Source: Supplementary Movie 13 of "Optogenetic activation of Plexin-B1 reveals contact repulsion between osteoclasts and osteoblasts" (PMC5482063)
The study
The authors build optoPlexin, a light-controlled Plexin-B1. It joins the photoreceptor Cry2, a fluorescent protein and the intracellular part of Plexin-B1, and is expressed with a membrane anchor, CIB-CAAX. Blue light is designed to bring it to the plasma membrane and cluster it. They use it to study how the receptor affects cell shape and movement.

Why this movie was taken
It tests a mutant, mCherry-optoPlexin-delPBD, lacking the C-terminal PDZ-binding domain through which Plexin-B1 associates with the RhoA activators PRG and LARG. The cell is a mouse osteoblastic MC3T3-E1 cell. Left: DIC, showing cell shape; the magenta circle marks the illuminated spot (5 µm wide, 440 nm light). Right: TIRF image of the mCherry-tagged mutant near the coverslip, in pseudocolour (bar 1.0 to 8.0, dark/purple low, red high). Clock in min:s, from -02:30 to 07:30, about 10 s per frame; time zero is presumably the start of illumination. Scale bar 10 µm in the matching figure.

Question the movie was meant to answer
With this mutant, what happens to the protein signal and to the cell edge, near the illuminated spot and elsewhere, before and during local illumination?

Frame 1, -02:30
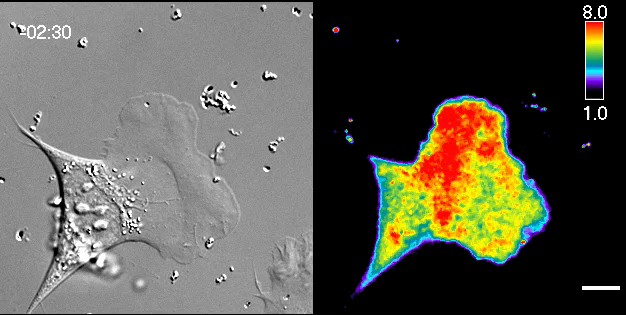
This migrating osteoblastic cell is polarised and not yet stimulated. It has spread a broad, thin, lobed lamella ahead of a thick, granule-filled cell body, while concave sides run into tapered tails at the rear, a shape suggesting tension between adhesions. Such a lamella normally balances Rac-driven actin assembly, which pushes the edge out, against RhoA-driven myosin contraction, which pulls it in.

In osteoblasts, Plexin-B1 is the receptor for Semaphorin 4D, and it can activate RhoA through PRG and LARG bound at its C-terminus. The mutant lacks that docking site but retains the light-sensing Cry2, so the experiment can separate two steps: recruitment of the receptor's intracellular part to CIB-CAAX at the membrane, and any edge response that follows.

No illumination circle is present yet. The mCherry mutant already gives signal across the whole basal footprint, strongest in one lobe and a band running back beside the cell body, and weakest along the rim and tails. Without blue light most of it should be cytosolic, so this pattern probably reflects how much cytoplasm lies within the TIRF layer, perhaps with some basal membrane binding. It therefore serves as the baseline, and one frame cannot show whether any edge is advancing or retracting.

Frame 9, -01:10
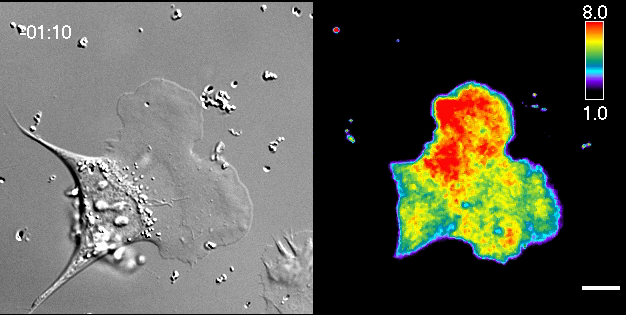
The cell is migrating before any local illumination: both front lobes protrude while the cell body and rear follow. In 80 s the front edges advance about 3-4 µm, and the concave rear side moves forward about 5 µm. The notch between the lobes deepens because they push out on either side of it, while the lower lamella margin barely moves. The tips of the tails stay anchored as the body pulls away, stretching and thinning the tails, consistent with actin assembly at the front and myosin contraction behind. The cell can evidently do this while carrying the mutant.

The mCherry mutant is not being recruited to a new site. Its strong band beside the cell body shortens toward the upper lobe, and signal falls across much of the rest of the footprint, including the tails. Redistribution and thinning of the cytoplasm probably explain this, with possible bleaching. The later light response must therefore be judged against a moving edge and a slowly declining signal.

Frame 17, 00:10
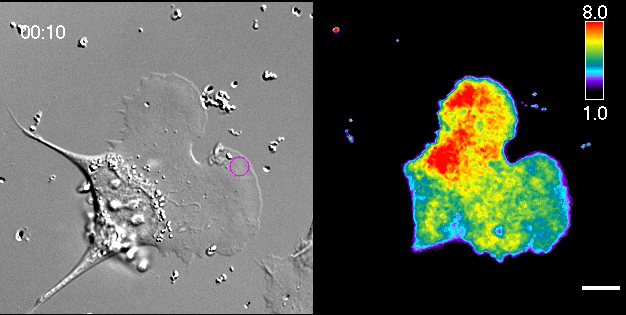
Local illumination has just begun, on a part of the lamella that is actively advancing. During the last minute before light, the side lobe pushed out about 2-3 µm at its front and about 5 µm at its upper shoulder. The marked spot therefore lies over lamella that has only just formed, a sensitive place to look for a switch from protrusion to retraction. Ten seconds into illumination this edge has not pulled back. Signal inside the spot has been climbing since before the light, because lamella is sliding into it, whereas established lamella just behind it stays flat, so there is no sign of mCherry mutant capture yet. Cry2 binds membrane-tethered CIB within about 10 s in other cells (PMC5309899), but under a small spot enough mutant must still diffuse in.

The upper lobe's tip has stalled since about -00:30, before any light, so its pauses are part of normal behaviour. The rear keeps moving forward, and the rearward flank of the upper lobe is now drawing inward, leaving short spikes that are probably retraction fibres. The mutant's strongest signal has shrunk to two patches in that lobe, probably as cytoplasm redistributes, with some bleaching.

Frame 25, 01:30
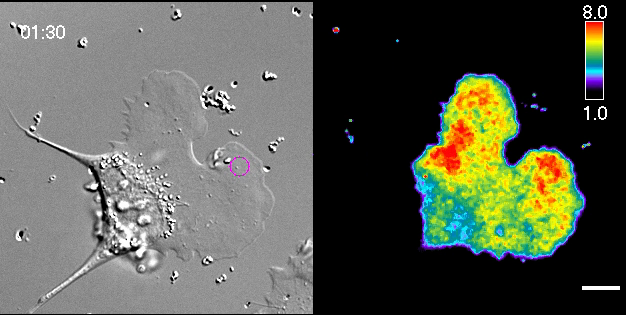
The illuminated side lobe is now capturing the mCherry mutant, yet its edge keeps advancing. Lamella that was already inside the lobe holds a flat signal until about 00:20, then rises from 00:30 to roughly a third higher by 01:30; the spot itself brightens more, partly because lamella was still filling it at first. The rise is obvious by 01:00 and forms a patch centred on the spot. Light-activated Cry2 is probably binding CIB-CAAX and trapping mutant that diffuses in from the cytosol. A weaker rise reaches the far part of the lobe some 20-30 s later, probably because activated Cry2 and membrane-bound complexes diffuse, or light scatters. Lobe thickening could add some signal, but would not readily explain this place and timing.

The lobe's front still protrudes about 3 µm, so recruitment has not yet tipped it into contraction. That fits a receptor tail unable to engage PRG and LARG, and hence RhoA, although a slower response remains possible. The upper lobe creeps forward by less than 1 µm, and the rear follows by 2-3 µm. Mutant signal falls in both regions, but no faster than before light, so this decline does not show that they are being drained. Total signal near the coverslip, which had been falling, now turns upward, as expected if the spot draws on cytosol above the TIRF layer.

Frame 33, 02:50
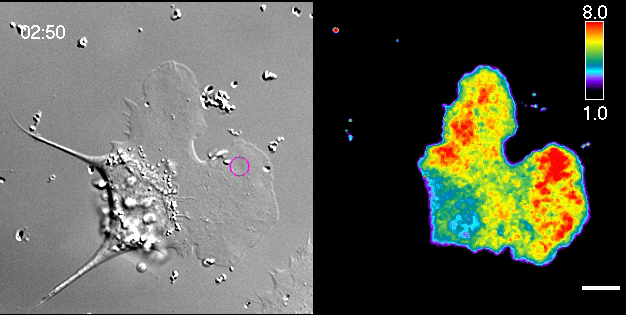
The side lobe keeps accumulating mCherry mutant and still does not contract. The patch at the illuminated spot strengthens and widens until it reaches the top of the display range from about 02:10, so further gain there cannot be read, and strong signal also appears in patches down the distal lobe from about 02:00. In other cells Cry2-CIB pairs take about 5 min to come apart in the dark (PMC5309899), so bound mutant probably has time to diffuse along the membrane from the spot; scattered light could add to this. Cry2 clustering may help retain it, but these patches do not prove that.

Elsewhere the signal is nearly steady: the cell body and the upper lobe's front barely change, and only the strong patches at the base of the upper lobe fade. Total signal near the coverslip rises slightly, so capture from deeper cytosol now outweighs bleaching, and no large drain of other regions is visible.

The lobe's front gains another 2-3 µm beside the spot but less than 1 µm further along, and its lower corner pushes out about 2 µm, while the unilluminated upper lobe resumes advancing by about 2 µm and the rear follows. Only the lower margin nearer the body draws in slightly, probably part of ordinary forward movement. Nearly three minutes of recruitment without local retraction fits membrane capture alone being insufficient, probably because PRG and LARG cannot dock. It is not yet strong evidence, because a lobe lit in the study's optoPlexin Movie 12 also took several minutes to withdraw.

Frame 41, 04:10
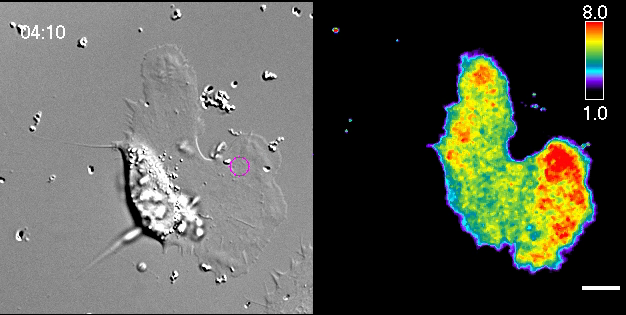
The migrating cell now lets go at its rear, while the illuminated lobe still holds its ground or protrudes. The upper tail thins and pulls back from 03:20 and sharply by 03:40; the lower one recoils by 04:00, becoming short and out of focus as it lifts off the substrate. The body springs forward about 5-8 µm, and the rear changes from concave to rounded as tension between the tail adhesions is lost. A cluster of rounded, refractile swellings that has sat on the body's lower flank since before light is carried round to the front of the body and becomes more prominent; pressure from the recoil may enlarge it. Since the tails were already stretching before light, ordinary myosin pulling and adhesion failure are the likelier cause of release, although a remote light effect cannot be excluded.

The mCherry mutant stays concentrated near the spot and along the distal lobe but has stopped accumulating: signal is highest around 03:00-03:30 and has begun to slip by 04:10, and the strongest patch now lies about 3 µm outward from the spot centre. Its low signal beneath the body becomes more even, probably as cytoplasm and nucleus shift, while the upper-lobe patches fade. The illuminated lobe gains about 1-3 µm, stalling along the margin directly outward from the spot after about 03:50, and the upper lobe gains about 4 µm, so capture has produced no clear local retraction after four minutes.

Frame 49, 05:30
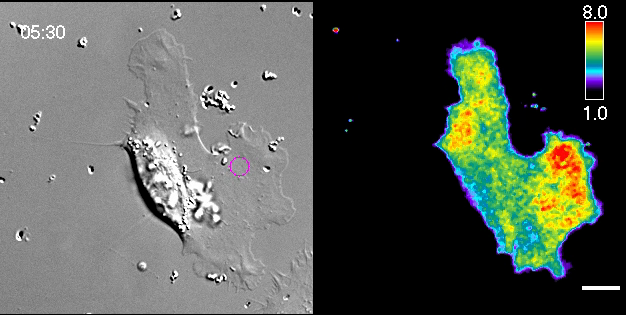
The cell has completed its main rear release and is branching its front, and the illuminated end of the side lobe still protrudes. The remnant of the lower tail thins to a barely visible fibre by about 05:00, and the freed lower rear flank advances about 6-7 µm and straightens, probably as myosin reels in poorly attached membrane. One thin upper fibre still holds.

Near the spot, the lobe's upper edge pushes out about 2 µm and becomes ragged, and its outer corner gains about 2 µm; the unilluminated upper lobe extends 3-4 µm. The lobe's lower flank does draw in about 3 µm from 04:40, leaving a notch beside a new spiky projection. This lies nearly 20 µm from the spot, so protrusion splitting is the likelier cause. The membrane just inside it carries about as much mutant as the rim near the spot, however, so a weak local effect cannot be ruled out.

The mCherry mutant declines throughout: the patch shrinks and its centre now sits about 4 µm outward from the spot, toward the advancing edge, while distal-lobe and upper-lobe signals also fall. The basal footprint shrinks by about 4% over the same time, so dilution over a larger lamella is not the reason. Bleaching is likely, and some Cry2-CIB release or local thinning of the lobe is possible.

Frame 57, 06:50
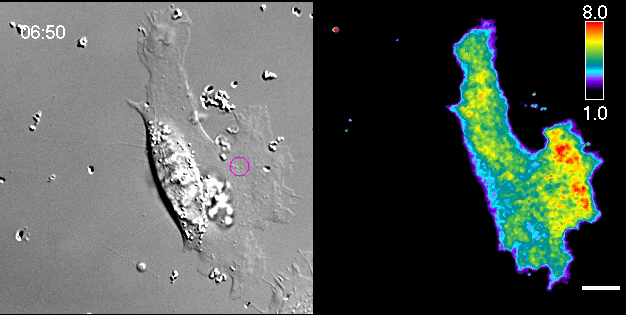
The cell now releases most of its last rear anchorage and moves its body toward both fronts. The upper rear corner of the body gives way at about 06:10-06:20, leaving only a faint fibre behind. The corner swings forward about 5 µm and a new pointed anchor forms higher on the flank. Myosin tension pulling on an ageing adhesion is the likely cause. As the corner collapses, the base of the upper lobe narrows and its basal patch of mCherry mutant fades, so that patch probably marked locally thick or closely attached cytoplasm rather than captured receptor.

The illuminated lobe still does not retract: its upper edge gains about 3 µm and a pointed shoulder pushes outward 2-3 µm. The outer margin between its points stalls, becoming ragged and folded, which suggests ruffling rather than contraction. The unilluminated upper lobe advances about 5 µm. The lower front also extends toward a neighbouring cell, and by 06:50 a spike from that neighbour comes within about 1-2 µm of it.

Mutant signal keeps declining, but remains highest in the illuminated lobe, in a patch 4-5 µm outward from the spot and along the outer margin. Protrusion beside this sustained enrichment further supports recruitment without effective RhoA signalling, although RhoA was not measured.

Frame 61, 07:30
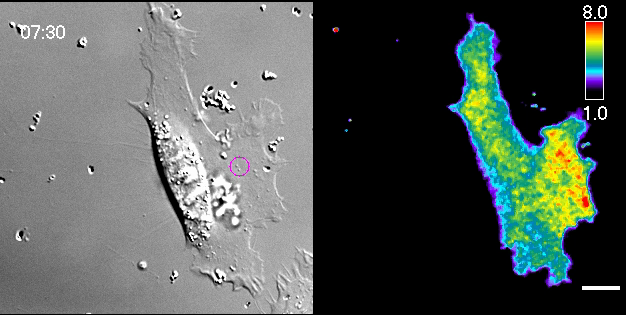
The illuminated lobe is remodelling its edge rather than collapsing, with protrusion now concentrated at its upper outer corner. From about 07:00 this corner extends a thin sheet, gaining 3-4 µm, while the outer points blunt and draw back 1-2 µm. The ragged fringe between them is withdrawn, leaving a smooth, thickened, slightly concave margin whose mutant-filled lamella moves back by less than 1 µm. Such small, mixed movements look like ordinary actin turnover and ruffling; coordinated RhoA-driven contraction should pull in the whole margin. The unilluminated upper lobe also advances at least 1-2 µm, and the body creeps 1-2 µm, leaving fine retraction fibres.

The lower front meets or nearly meets spikes of the neighbouring cell around 07:00-07:10, then folds up into a thick ruffle while the gap reopens. A contact response between the cells could explain this, but so could ordinary ruffling.

The mCherry mutant remains enriched in the illuminated lobe. Its strongest patch, about 4 µm outward from the spot, weakens, while a small one persists at the outer margin and signal within the spot itself recovers slightly.

In this one cell, sustained recruitment caused no clear local retraction, consistent with a need for PRG/LARG docking; proving that requires the intact receptor for comparison.

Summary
The experiment separates capturing Plexin-B1's intracellular part at the membrane from what it then does to the cell. Blue light lets Cry2 bind CIB-CAAX, but this mutant lacks the tail that docks PRG and LARG, so it should activate RhoA poorly.

From -02:30 to 00:00 the cell was already migrating on two frontal lobes, the upper one stalling from about -00:30, while mutant signal declined, probably through cytoplasm redistribution and some bleaching. After illumination, mutant accumulated in the lit lobe from about 00:30, was obvious by 01:00 and spread through that lobe by 02:40. It was highest around 02:10-03:30, where the display is saturated at the spot, and declined from about 04:00 but stayed enriched in that lobe to 07:30. Elsewhere signal fell no faster than before light, and total signal near the coverslip rose for about three minutes. The captured mutant therefore probably came largely from deeper cytosol rather than from visible draining of other regions.

The illuminated lobe kept protruding, while the other lobe extended further and narrowed. The rear tails released at 03:20-04:10 and a last corner at about 06:10-06:20, probably under myosin tension. From about 04:50 the illuminated margin turned ragged, with small mixed movements. Around 07:00 the lower front met or nearly met a neighbouring cell and then ruffled.

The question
Local light recruited the mutant to the illuminated lobe, but the nearby edge showed no sustained retraction. Before light there was no enrichment there and the lobe was advancing. Between 00:10 and 02:50 the signal at the spot changed from moderate to the strongest in the cell while the edge moved outward. By 07:30 the lobe's upper edge was about 11-13 µm further forward than at light onset, although its outer points had drawn back 1-2 µm in the last 40 s. Elsewhere, signal fell, the unilluminated lobe advanced after its stall and the rear retracted; the lower flank drew in by about 3 µm, nearly 20 µm from the spot.

The movie answers the descriptive question clearly for this one cell. It answers only partly why: RhoA was not measured, and intact optoPlexin is not shown here. In the study's optoPlexin Movie 12 the lit lobe did withdraw, but only completely after about 8-11 min, so a very slow response of the mutant is not excluded. In other cells, bringing the catalytic part of PRG to the membrane with Cry2 and CIB is enough to raise RhoA activity and contractility (PMC5309899), which fits the missing docking step.

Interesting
First, the captured mutant spread across the lobe, and its strongest patch moved from within 2 µm of the spot centre until 03:20 to 4-5 µm outward by 06:50, as the edge advanced. Membrane diffusion, scattered light, outward membrane flow or local bleaching at the spot could explain this (fairly sure it is real). Varying spot position and photobleaching captured mutant would distinguish them.

Second, the illuminated edge became ragged and notched from about 04:50. The mutant probably retains Plexin's GAP domain, which in other work acts on R-Ras, M-Ras and Rap (PMC4138210) and could weaken adhesion, so weak residual signalling is possible. I am unsure, because the unilluminated lobe also became ruffled and spiky. A GAP-dead version and light on cells with Cry2-mCherry alone would test it.

Third, rounded swellings were already clustered on the lower flank of the body before light; they swung to its front when the tails released and were still there at 07:30. They therefore outlast ordinary blebs and were not created by the recoil, and could be vacuoles or stable membrane folds (a guess). Membrane and actin markers, with myosin inhibition, would tell.

